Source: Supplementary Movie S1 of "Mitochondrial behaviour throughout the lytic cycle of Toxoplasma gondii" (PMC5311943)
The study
The authors image the single mitochondrion of the parasite Toxoplasma gondii in its fast-replicating form, the tachyzoite, and examine its shape and position at different stages of the cycle of invading, growing in and leaving host cells. Parasites are grown in human foreskin fibroblasts.

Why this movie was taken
It is part of the validation of a new mitochondrial marker, in dividing parasites inside a host cell, with no drug treatment. Filming begins when the inner membrane complex (IMC) of the daughters forms; the IMC is a layer of flattened sacs under the parasite's plasma membrane. Two parasites are followed. 215430-YFP (green) labels the periphery of the mitochondrion; IMC3 (magenta) labels the IMC of mother and daughter cells. The left panel appears to show the mitochondrial marker alone in greyscale, and the right panel is the merge. The printed clock, read as h:min:s, runs from 00:00:00 to 02:15:00; the frame interval is not stated. Scale bar 5 µm.

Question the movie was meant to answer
How do the shape and position of the mitochondrion, relative to mother and daughter cells, behave over time during division?

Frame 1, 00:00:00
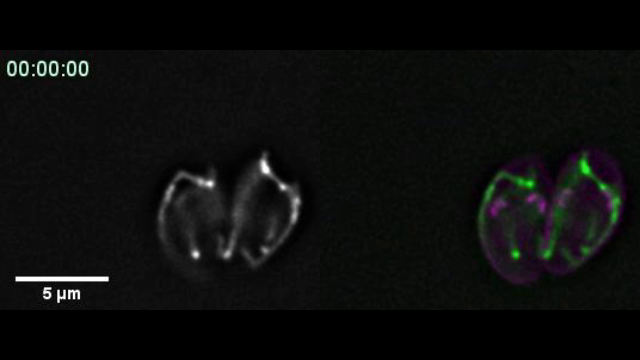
Two Toxoplasma tachyzoites lie side by side, almost certainly sharing one parasitophorous vacuole inside a fibroblast that is not itself visible. Each tachyzoite has a single mitochondrion, so it cannot rely on random sharing of many copies: the organelle must grow, branch and be partitioned with every division. Tachyzoites divide by endodyogeny, assembling two daughters inside an intact mother. Each daughter is built on an IMC and cytoskeletal scaffold that extends from its apical end toward the base, enclosing organelles as it grows. From other work, the mitochondrion is among the last to enter. The movie tests when and where it does so, and whether the 215430-YFP marker follows it faithfully.

Both parasites are at early budding. In the one with the clearer view, IMC3 marks two short caps within the fainter maternal IMC, their open sides facing the basal end; its neighbour shows weaker patches, probably buds partly out of focus. The mitochondrion still belongs to the mother: it runs as a thin tubule beneath her periphery and bends across the cell on the apical side of the buds, resembling the known lasso form. No branch clearly enters a bud. The bright basal spots may be tubule seen end-on, so apparent gaps need not be breaks.

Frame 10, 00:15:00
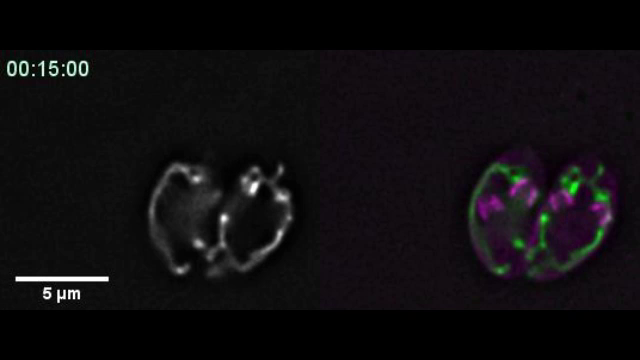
Both mothers are building their daughters in near synchrony, as expected for sister parasites sharing a vacuole. IMC3 now outlines two stronger, longer cups in each cell, so the neighbour's faint patches were indeed buds. The cups are still confined to the apical half, and the scaffold probably lengthens by adding IMC and cytoskeletal material at its open, basal-facing edge.

The mitochondrion has been reshaped but not yet partitioned. In the neighbour, its tubule traces much of the maternal periphery around the buds, and the basal stretch that looked interrupted is now nearly continuous, which favours an intact loop moving through the focal plane over real breaks. Near the apical end it shows a short spur and a small ring beside the buds. These could be early branches, but because 215430-YFP marks the organelle's periphery, the ring could equally be a swollen segment in cross-section. No tubule clearly runs inside a cup, consistent with late mitochondrial entry.

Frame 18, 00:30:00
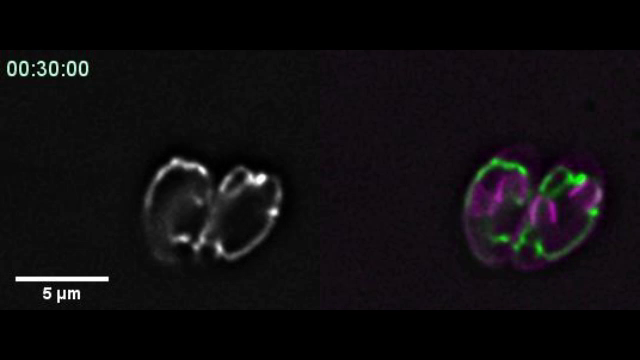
The daughter scaffolds keep lengthening while the mitochondrion stays outside them, so bud growth is running ahead of mitochondrial partitioning. IMC3 now outlines deeper cups in both mothers. In the neighbour's inner bud, two side walls run roughly 1.5 µm toward the base, up from about 1 µm, with no clear end wall at the basal side. That fits continued assembly at an open basal edge.

The maternal mitochondrion still changes shape outside the buds. In the neighbour, an elongated loop whose sides look like ordinary tubule now lies near the apical end, where a small ring and a spur were seen before. Whether it grew from that ring cannot be told: in non-dividing parasites filmed by the same authors every 10 seconds, rings, spurs and gaps come and go within a few minutes, so a 15-minute step can hide many changes. In dividing parasites, other work describes branches that form early and wait at the maternal periphery (PMC6448817), and the loop could be one of these. In the other parasite, a faint internal spot lies near a bud, too isolated to count as entry. Fading of its basal side probably reflects focus rather than loss.

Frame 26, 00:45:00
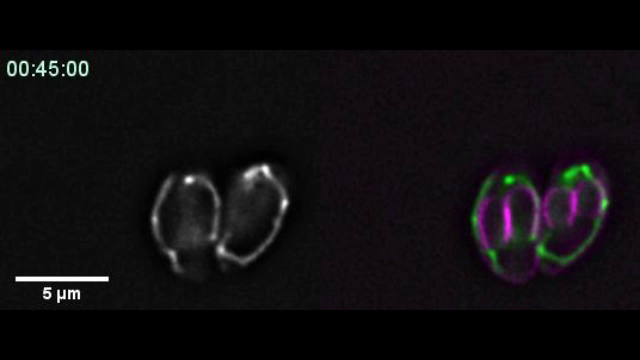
The daughters have lengthened markedly, yet the mitochondrion remains outside them, draped around the pair of buds. In the first parasite, IMC3 now outlines two long cups side by side, with walls of roughly 3 µm reaching well past mid-cell; its neighbour's reach about 2 µm. The first mother therefore looks further along, although both cells have shifted and tilt could exaggerate the difference. The line between the first mother's daughters carries about twice the IMC3 signal of their outer walls, as expected if it is two facing walls too close to resolve.

In the first parasite, the mitochondrial tubule follows the outer flanks of the buds. On one side it lies about 0.3 µm outside the daughter IMC3 and continues past the open rims into the basal cytoplasm; on the other the two coincide within the resolution, so which lies outside cannot be told there. In the neighbour it still sweeps around the base below the buds, while the apical loop now appears as a compact, bright patch, either collapsed or viewed at another angle. Faint haze near the first parasite's bud openings is too diffuse to call entry; it is probably out-of-focus mitochondrion.

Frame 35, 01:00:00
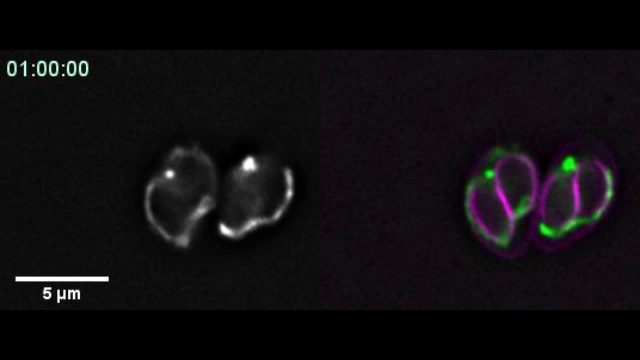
The daughters now take up nearly half of each mother's area in this plane, and the mitochondrion is confined to the space around them, moving from draping the buds to gathering at their basal ends. IMC3 outlines scaffolds about 2.7 µm long in the neighbour, up from 2. In the first parasite they are a little over 3 µm, hardly longer than before, so elongation there may be ending. Their narrowing toward the base, clearest in the first, suggests the basal rims are beginning to constrict. Fainter maternal IMC3 still surrounds both pairs.

In the neighbour, the basal tubule no longer sweeps wide below the buds but follows their ends and bends inward where the daughters meet. In the first parasite, a thickened stretch joins the two basal ends and may reach into one opening. This is the best candidate yet for entry, though overlap in depth could mimic it. Each pair also has a bright apical spot in the cleft between daughters, probably tubule crossing there and seen end-on. Most of the mitochondrion remains outside.

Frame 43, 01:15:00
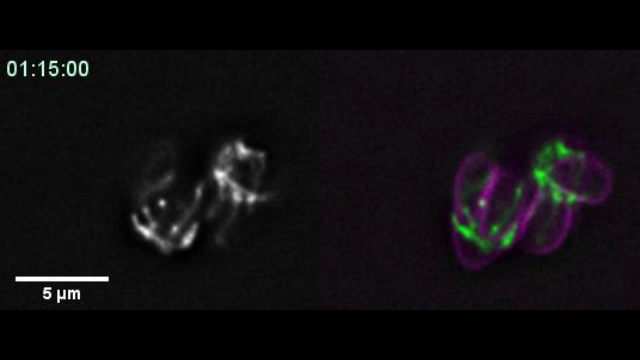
The mitochondrion now appears to be entering the daughters, a sharp change within one 15-minute step after an hour spent outside them. In the first parasite, the smooth peripheral tubule has given way to a branched basal network, with several thin arms running toward the apical end within the daughter outlines. In the neighbour, most of the organelle is gathered where the daughters' basal ends meet, and fine branches reach into both. One network feeding both members of a pair would give each daughter a share before the connection is cut. Branches lying over a daughter could mimic entry, but arms in all four make that less likely.

Both pairs are probably emerging at the same time. No second IMC3 outline encloses their rounded apical ends any more; maternal IMC3 persists only at the base, as a pouch beneath the first pair and a fainter arc at the neighbour's basal junction. Other work shows maternal IMC being recycled into daughters after they emerge (PMC4134349). The neighbour's daughters have also swung apart and turned markedly. What draws the branches inward is not shown. Other work implicates myosin A, because mitochondrial delivery is delayed without it (PMC11486366).

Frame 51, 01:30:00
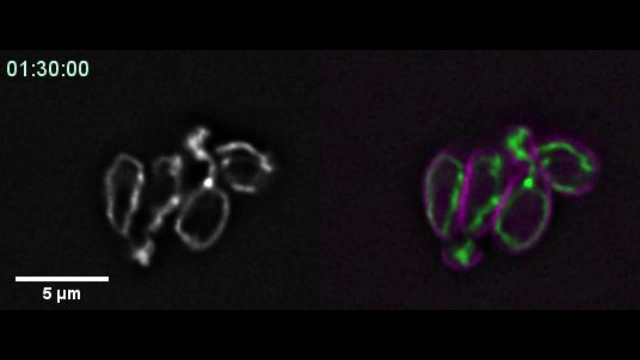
All four daughters now hold substantial mitochondrion, so the branches were entering. Within one 15-minute step, fine arms have become peripheral tubules just inside each IMC3 outline. One daughter of each pair shows a nearly closed loop, while the siblings show arcs, probably loops cut obliquely. The lasso form is thus re-established almost as soon as the organelle enters. Other work finds that the tether proteins LMF1 and IMC10 form complexes once mitochondrion reaches the daughters (PMC9845740), which could spread the tubule along the pellicle, though nothing here labels a tether.

Partitioning is not total. A compact clump remains at the basal junction of each pair, held in a cup of IMC3 in the first pair and with fainter IMC3 around the neighbour's. Each is probably mitochondrion left in the shrinking maternal remnant, or residual body. In the neighbour, a thin tubule still joins this clump to a bright spot at one daughter's basal pole, likely a narrowing neck where separation will occur. The other daughters show dim gaps between clump and tubule. A single plane cannot say whether those are cuts or links passing out of focus.

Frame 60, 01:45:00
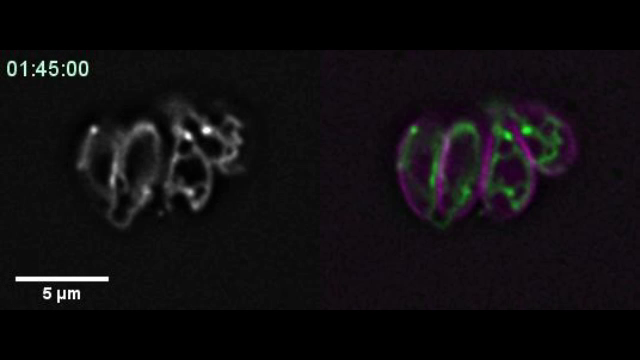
The daughters appear to be taking up mitochondrion that still lay at their shared base, while at least one pair remains physically linked. In the first pair, the compact basal clump and its IMC3 surround have given way to a thin, U-shaped tubule that leaves one daughter, passes just beyond the converging IMC3 outlines and enters the other. Much of the clump was therefore probably mitochondrion in transit rather than residual-body leftover, and the loss of its IMC3 cup fits the maternal remnant being dismantled. A shift in focal plane could account for some of the change.

In the neighbour, the clump has become faint haze at the basal junction, and the narrow neck is no longer distinct. Bright spots sit near both daughters' basal poles, on either side of their facing IMC3 walls, and from each a dim arm rises toward the haze. This pair may therefore also be linked, just outside the focal plane. Inside its daughters, cross-links and a small ring now show where simple loops and arcs lay before. Such details change within minutes in non-dividing parasites too, so they need not mark a step in inheritance, and cell tilt may exaggerate them.

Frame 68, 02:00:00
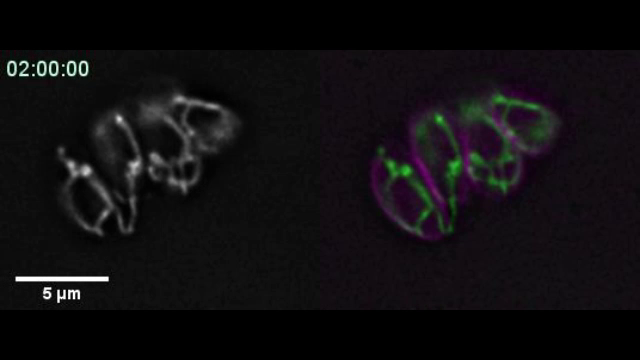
The first pair still shares one mitochondrion at least 15 minutes after the link was first clear, so in this pair scission lags well behind entry. The connecting tubule persists at the daughters' basal ends but has drawn into a narrow hairpin, its arms about 0.8 µm apart instead of 1.2 µm, one arm joining each daughter's network. Closer packing of the basal ends, or uptake of slack, could tighten it. Other work also finds sister mitochondria linked at the base for a variable time before they separate (PMC6448817). No break is visible here.

In the neighbour pair, the paired bright spots have given way to haze at one basal pole and a weaker spot at the other. No link is evident, although the haze could hide one. Inside, one daughter shows a ladder of small rings toward the apical end, while its sibling shows a simpler loop with a side branch. These may be short-lived folds or an oblique view, because all four cells have turned and a tubule can change this much within minutes; lasting branching or fusion cannot be read from them. Weaker IMC3 could reflect daughter maturation, but focus or bleaching would look similar.

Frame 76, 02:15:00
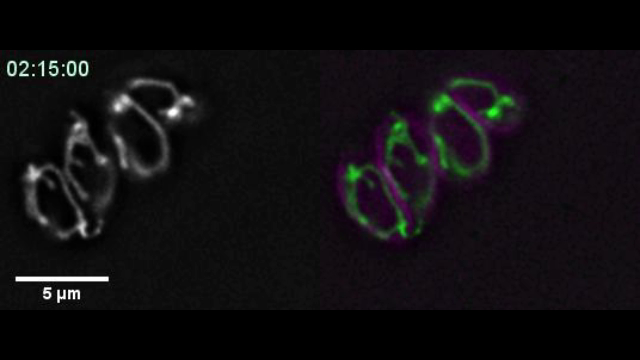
The daughters' mitochondria appear mostly as broad peripheral loops and arcs, while the first pair probably still shares a basal connection. Where the hairpin was, a hook now joins a bright node on one daughter to a fainter arm on the other. It has not clearly shortened: its arms are still nearly 1 µm apart near the bend. The bend itself is dim but above background, about as bright as the link was at 01:45. This could be a thin remaining neck or two ends that have just parted and blur together, so scission may be close or may fall after filming ends.

In the neighbour pair, one daughter shows an open loop around its apical end, with paired bright spots near its basal pole. Its sibling shows an arc that starts at the basal junction and ends in bright apical spots. The two networks approach within about 1 µm there, and the dim signal between them is similar to that at the first pair's bend, so neither separation nor a bridge is established.

Overall, the mitochondrion stayed outside the elongating buds, entered late and abruptly as maternal IMC3 disappeared from around the daughters, then spread beneath each daughter's IMC within about 15 minutes, with separation lagging in at least one pair.

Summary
A Toxoplasma tachyzoite has one mitochondrion, so each division must share it between two daughters built inside the mother. At 00:00 both mothers carried early IMC3-marked buds, while the mitochondrion ran as a tubule beneath the maternal periphery. The bud scaffolds lengthened toward the base, to about 3 µm by 01:00, and the mitochondrion stayed draped around them, then gathered near their basal ends. A possible first entry appeared at 01:00. By 01:15 the organelle had become a branched basal network sending arms into the daughters, and in both pairs maternal IMC3 was left only at the base. By 01:30 all four daughters held peripheral tubules just inside their IMC. Each pair then still had a basal clump. By 01:45 the first pair's clump had given way to a thin tubule linking its daughters, and the neighbour's had become haze. The first pair's link was a narrow hairpin at 02:00 and a dim hook at 02:15, with no clear break. By the end, the daughters' mitochondria were mostly broad loops or arcs. The two mothers divided nearly in step.

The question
The movie answers the question partly, and clearly for the main order of events. The mitochondrion stays maternal and outside the buds while they elongate (00:00 to 00:45), collects basally (01:00), enters late (01:15), then lines each daughter's periphery (01:30 to 02:15). Its lasso-like shape is therefore remodelled during partitioning and largely restored afterwards. The entry time is known only to within about 15 minutes, and branch overlap in depth makes 01:00 and 01:15 less certain than 01:30. The file holds only ten time points, and in non-dividing parasites filmed every 10 seconds, spurs, rings and gaps change within minutes, so the fine branching seen here cannot be followed from one time point to the next. Final separation is not resolved in either pair: the first probably remains linked at 02:15, and the neighbour may be linked through out-of-focus mitochondrion. Only two mothers were followed.

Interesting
First, entry looks switch-like: about an hour outside the buds, then branches in all four daughters within one or two time points. It coincides with loss of maternal IMC3 from around the daughters' apical ends in both pairs. I am fairly confident of the timing, not the cause. Emergence and entry may share a cue without one driving the other; without myosin A, branches often enter only after the daughters emerge (PMC11486366), so the two can be uncoupled. Faster volumetric imaging with a basal-complex marker, plus depletion of constriction factors, would test this.

Second, the first pair's daughters kept a mitochondrial bridge for at least 15 minutes, probably 30, so their mitochondria may still exchange contents after partitioning. I am moderately sure of the bridge and unsure of continuity. Other work saw a basal link disappear with DrpC at the end of the tubule (PMC6448817). Photobleaching or photoactivating a matrix marker in one daughter would test exchange; inhibiting DrpC would test scission.

Third, the first pair's basal clump gave way to a linking tubule between 01:30 and 01:45, suggesting that late material is drawn into daughters rather than discarded in the residual body. The neighbour is less clear, because haze stayed at its basal junction through 02:00. Loss of LMF1 or IMC10 leaves excess mitochondrion in the residual body (PMC9845740), so uptake of this remainder may depend on tethering. This is tentative, because focus shifts could remove signal. Photoconverting the clump and tracking it in three dimensions would decide.

